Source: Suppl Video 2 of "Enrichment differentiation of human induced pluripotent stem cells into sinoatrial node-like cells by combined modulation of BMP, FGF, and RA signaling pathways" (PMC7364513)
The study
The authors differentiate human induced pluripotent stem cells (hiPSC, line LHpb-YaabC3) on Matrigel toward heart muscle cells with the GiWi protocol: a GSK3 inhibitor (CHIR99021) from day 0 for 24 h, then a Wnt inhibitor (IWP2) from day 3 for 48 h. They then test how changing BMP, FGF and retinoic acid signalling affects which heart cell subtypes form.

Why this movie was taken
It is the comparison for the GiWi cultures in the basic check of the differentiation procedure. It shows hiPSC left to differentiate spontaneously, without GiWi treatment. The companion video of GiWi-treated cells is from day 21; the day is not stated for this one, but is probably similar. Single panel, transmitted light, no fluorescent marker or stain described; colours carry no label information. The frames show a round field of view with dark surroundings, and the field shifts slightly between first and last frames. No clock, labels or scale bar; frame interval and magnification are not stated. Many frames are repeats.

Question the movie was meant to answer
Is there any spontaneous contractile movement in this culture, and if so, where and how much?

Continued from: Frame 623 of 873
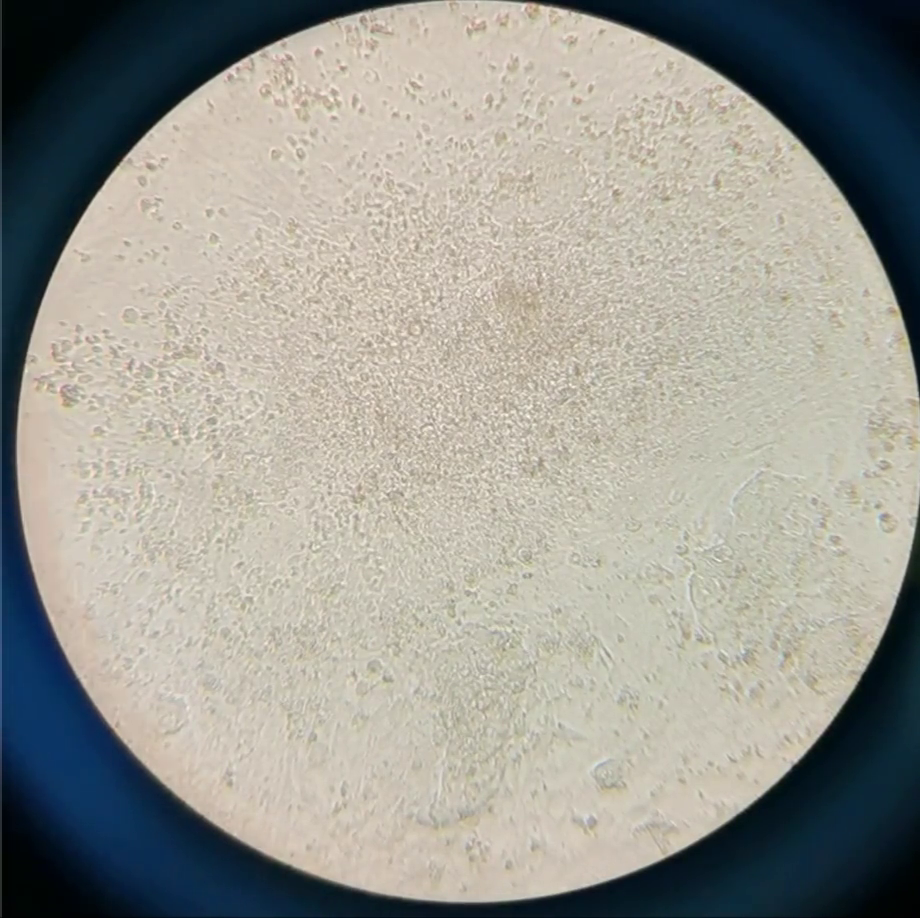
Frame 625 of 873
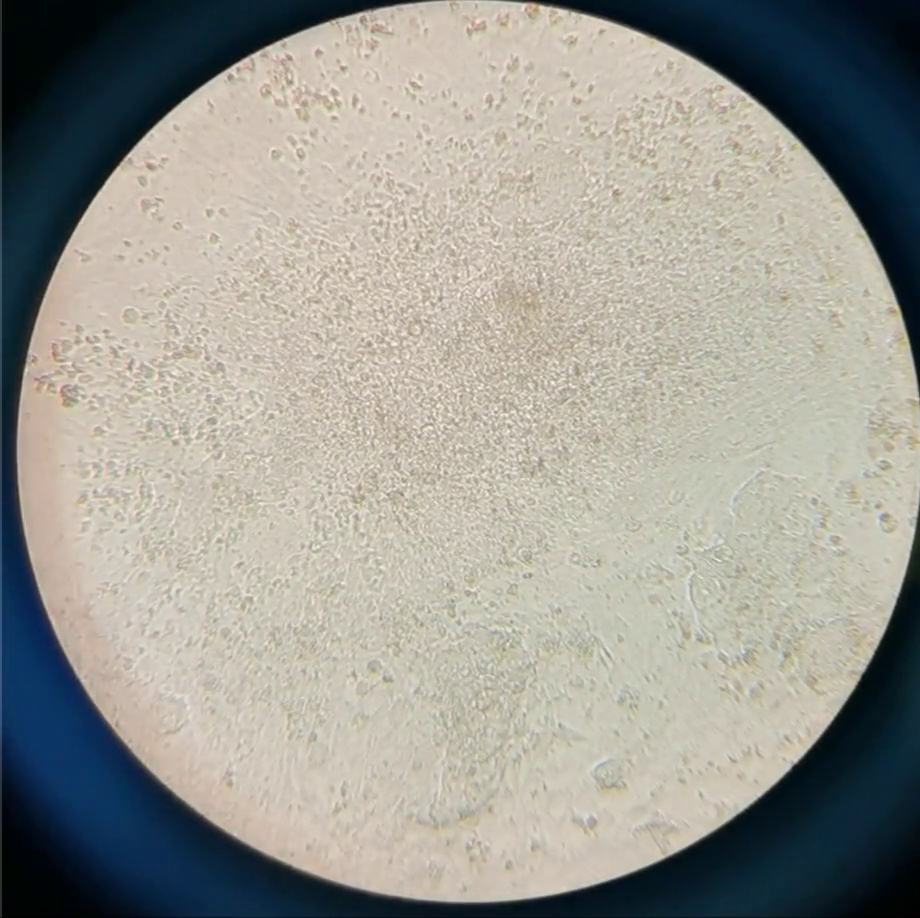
The culture stays mechanically still across these adjacent moments: the rounded cells beside the mound, the thinner sheet below them and the mound's near edge keep their spacing, with no cells drawn toward a local focus. The margin under the sheet darkens slightly, but the cells there do not shift, so this is the same illumination flicker seen before and not a twitch.

At ordinary video rate this would be well under a tenth of a second, shorter than a full contraction and relaxation in hiPSC-derived cardiomyocytes. It could therefore catch only a patch already moving quickly, and none is seen. A patch resting between beats, or held briefly near peak shortening, would look equally still, so the case against regular, large-scale beating is essentially unchanged.

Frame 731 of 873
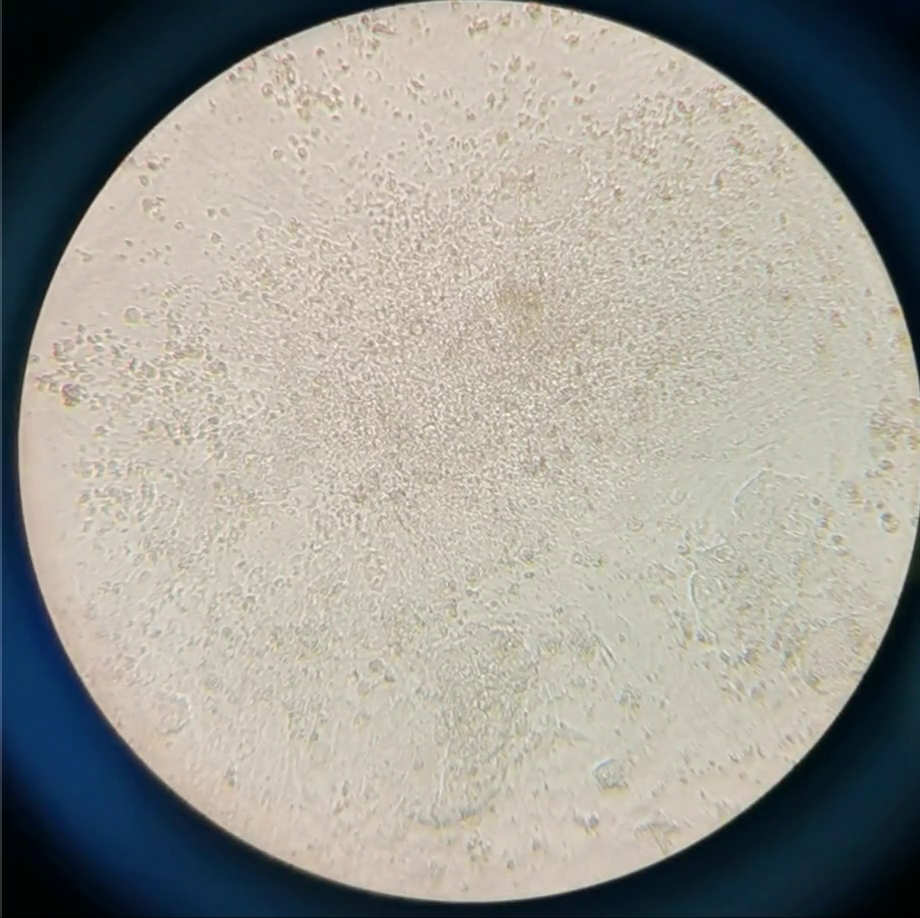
The culture still shows no beating. The mound, the thin sheet beside it and the small rounded aggregate near the margin keep their spacing throughout, apart from a very slight shift shared by the whole field. The margin brightens and then partly dims again, but the cells beneath it stay put, so this is illumination and not tissue movement.

In single hiPSC-derived cardiomyocytes studied elsewhere, shortening and relaxing filled about 15 to 59 percent of each cycle (PMC3984432), because calcium must be pumped back into the sarcoplasmic reticulum or out of the cell before sarcomeres relax. At ordinary video rate this interval covers more than three seconds, so a large patch beating at most of those rates would have been seen to shorten; only a very slow one could rest throughout. Other contractile cells, such as smooth muscle, could differ: their shortening might be too gradual to notice here. The stillness argues against strong rhythmic contraction in this field, not against every muscle lineage.

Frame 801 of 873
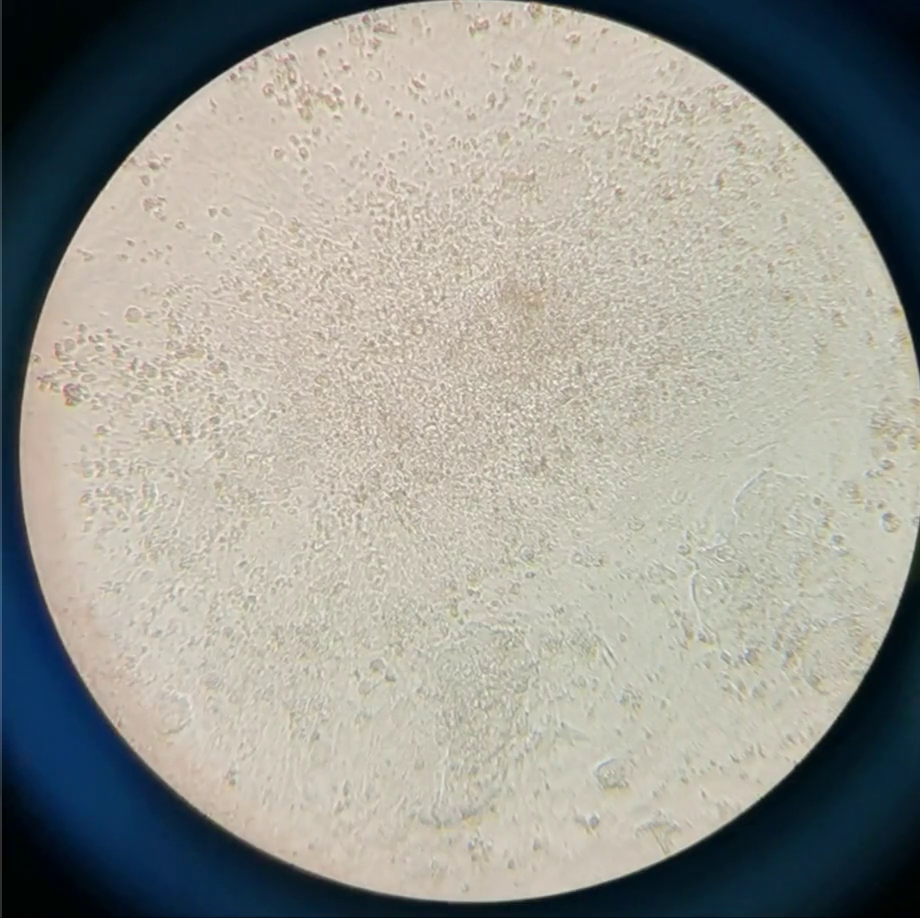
The culture still shows no beating: the mound, the curved tissue borders and the rounded and elongated cells near the margin keep their spacing throughout. The margin darkens and partly recovers, but the cells beneath it are neither drawn together nor released, so the change is in the lighting.

At ordinary video rate this interval lasts between two and three seconds, so a slow pacemaker, whose pause can be far longer than its contraction, could rest throughout it. Stillness could also hide a few cardiomyocytes that cannot drive the tissue. In other cultures, coupled non-excitable cells load cardiomyocytes electrically, adding membrane to be charged (PMC7113375), and stiff or tightly adherent neighbours could resist a small cluster's pull. Whether either applies here is a guess; calcium imaging or a troponin stain would be needed to tell.

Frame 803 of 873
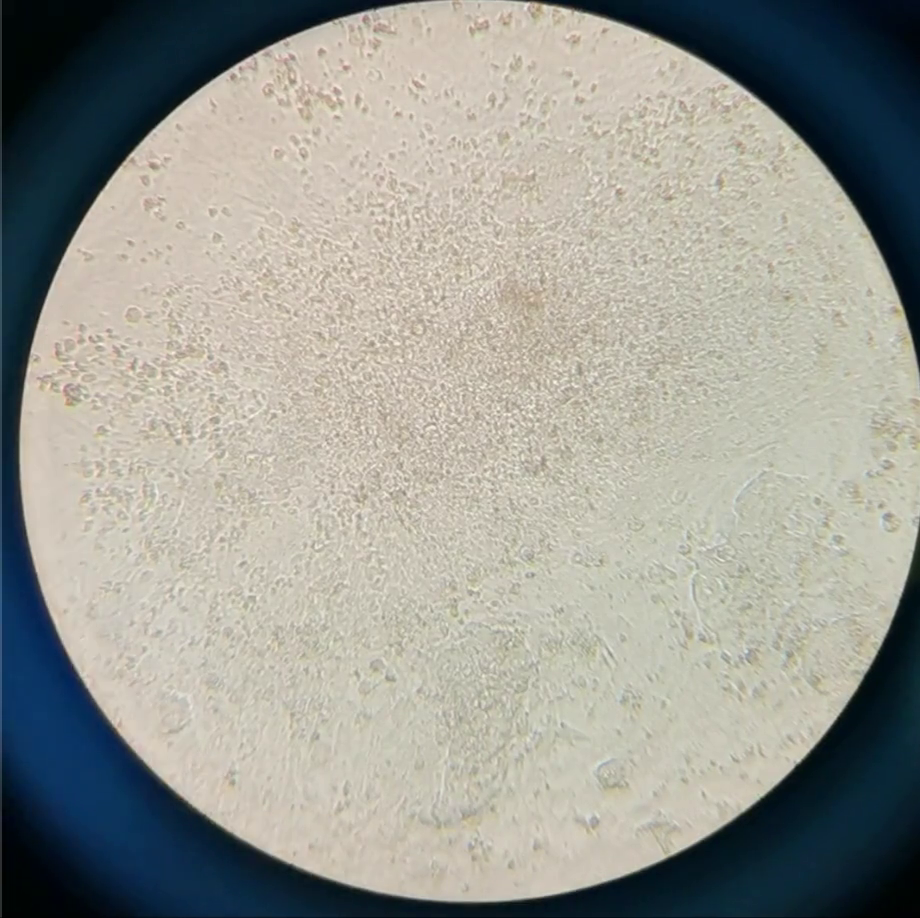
The culture stays still across this very short step: the rounded cells beside the mound, the small ring-shaped aggregate near the margin and the elongated cells around it keep their shapes and spacing. The margin lightens abruptly. A contraction could also alter transmitted light, because shortening cells thicken and bend light differently, but that would move their edges too, and none move here, so this is the lighting again.

If playback is near video rate, these moments are under a tenth of a second apart. That could catch a patch in fast shortening, but not one resting between beats or paused near its peak. The evidence against regular, large-scale beating is therefore essentially unchanged, and whether cardiomyocytes are absent, immature or quiescent remains open.

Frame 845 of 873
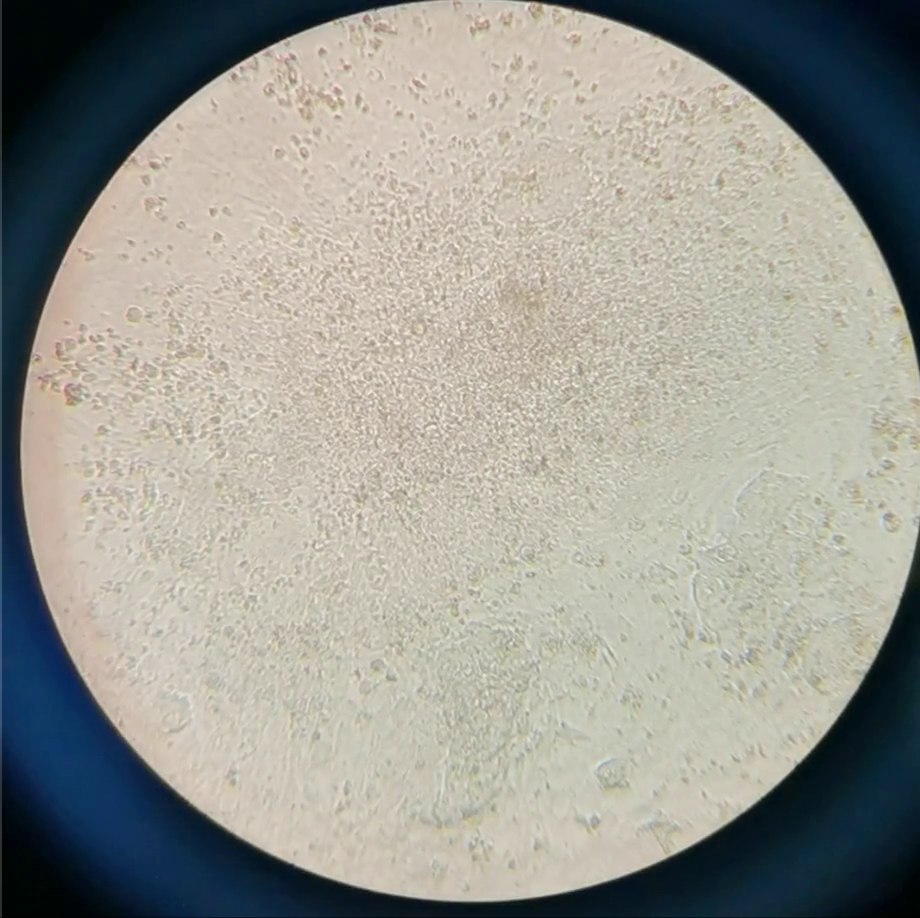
The culture still shows no beating: the dense mound, the compact patches with curved borders and the rounded cells beside the mound keep their spacing. The margin darkens partway through while its cells hold position, so this is lighting and not contraction.

Only the first part of the interval tests for beating. From about frame 821 the picture is frozen on a single image, so the unchanging cells and the shading that stays dark afterwards say nothing about the culture. If playback is near video rate, the live part lasts about 0.6 second. That could have caught a contraction in progress, but a patch beating once per second or slower could rest through it. This stretch therefore adds little to the case against beating.

The inference also stops at this field. In other undirected hiPSC cultures, cardiomyocytes can arise in scattered foci, so a beating focus elsewhere in the dish would be missed.

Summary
HiPSC left to differentiate without timed signals probably follow local Wnt, BMP and Nodal cues, so mixed lineages usually form and cardiomyocytes are rare. GiWi instead activates Wnt to make mesoderm, then inhibits it to favour heart muscle. Working cardiomyocytes would show themselves by calcium-driven sarcomere shortening that pulls on coupled and adherent neighbours.

In this culture, a dense mound, a thinner sheet with elongated cells, compact patches with curved borders and clustered rounded cells were present at frame 1 and kept their relative positions to the end. No tissue shortened and relaxed. Cells and field edge drifted together, by about 1% of the field width, so the drift is the camera's and not contraction; flickering light at the margin moved no cells. From about frame 821 the picture is frozen, so only the frames before it carry evidence. The interval is unstated; at ordinary video rate the movie would last about half a minute, too short to judge growth, slow migration or differentiation.

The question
There is no spontaneous contractile movement in this field, so there is no site or amount of beating to report. Through the live part, compared at every second frame, no region moved relative to its neighbours by more than about 0.04% of the field width, and the largest of these small steps look like image compression. The GiWi-treated companion culture, judged in the same way, beats plainly: its tissue moves back and forth by up to about 0.2% of the field width, some thirteen times in 250 frames. Beating of that size and rate would have been obvious here. Single hiPSC-derived cardiomyocytes studied elsewhere beat 12 to 66 times a minute and took 0.4 to 1 second per contraction and relaxation (PMC3984432), so at ordinary video rate the movie is long enough to include several beats even of a slow pacemaker. Twitches that move tissue less than about 0.05% of the field width, or confined to a few cells, could be missed, as could beating elsewhere in the dish. Stillness does not prove that cardiomyocytes are absent. One untreated and one treated field are consistent with GiWi being needed for beating but cannot by themselves show it.

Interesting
First, the compact patches with curved borders (frames 295 to 845) might be epithelial folds, or tissue curling where tension exceeds adhesion. I am confident of the borders but not of their identity. E-cadherin, vimentin and lineage stains with confocal sections would separate these, and laser cuts would test tension.

Second, elongated cells lie roughly parallel in parts of the thin sheet beside the mound. They might be stromal or smooth-muscle-like cells aligned by crowding or tension. The alignment is moderately clear; the identity is a guess. Vimentin, α-smooth muscle actin and calponin staining, plus blebbistatin, would test identity and the role of myosin tension.

Third, rounded cells are concentrated around the mound's outskirts and hold their places. They might be dying cells still attached, or loosely adherent survivors. I am fairly sure of the clustering but unsure of viability. Annexin V with a dead-cell dye, then gentle washing and replating, would distinguish them.

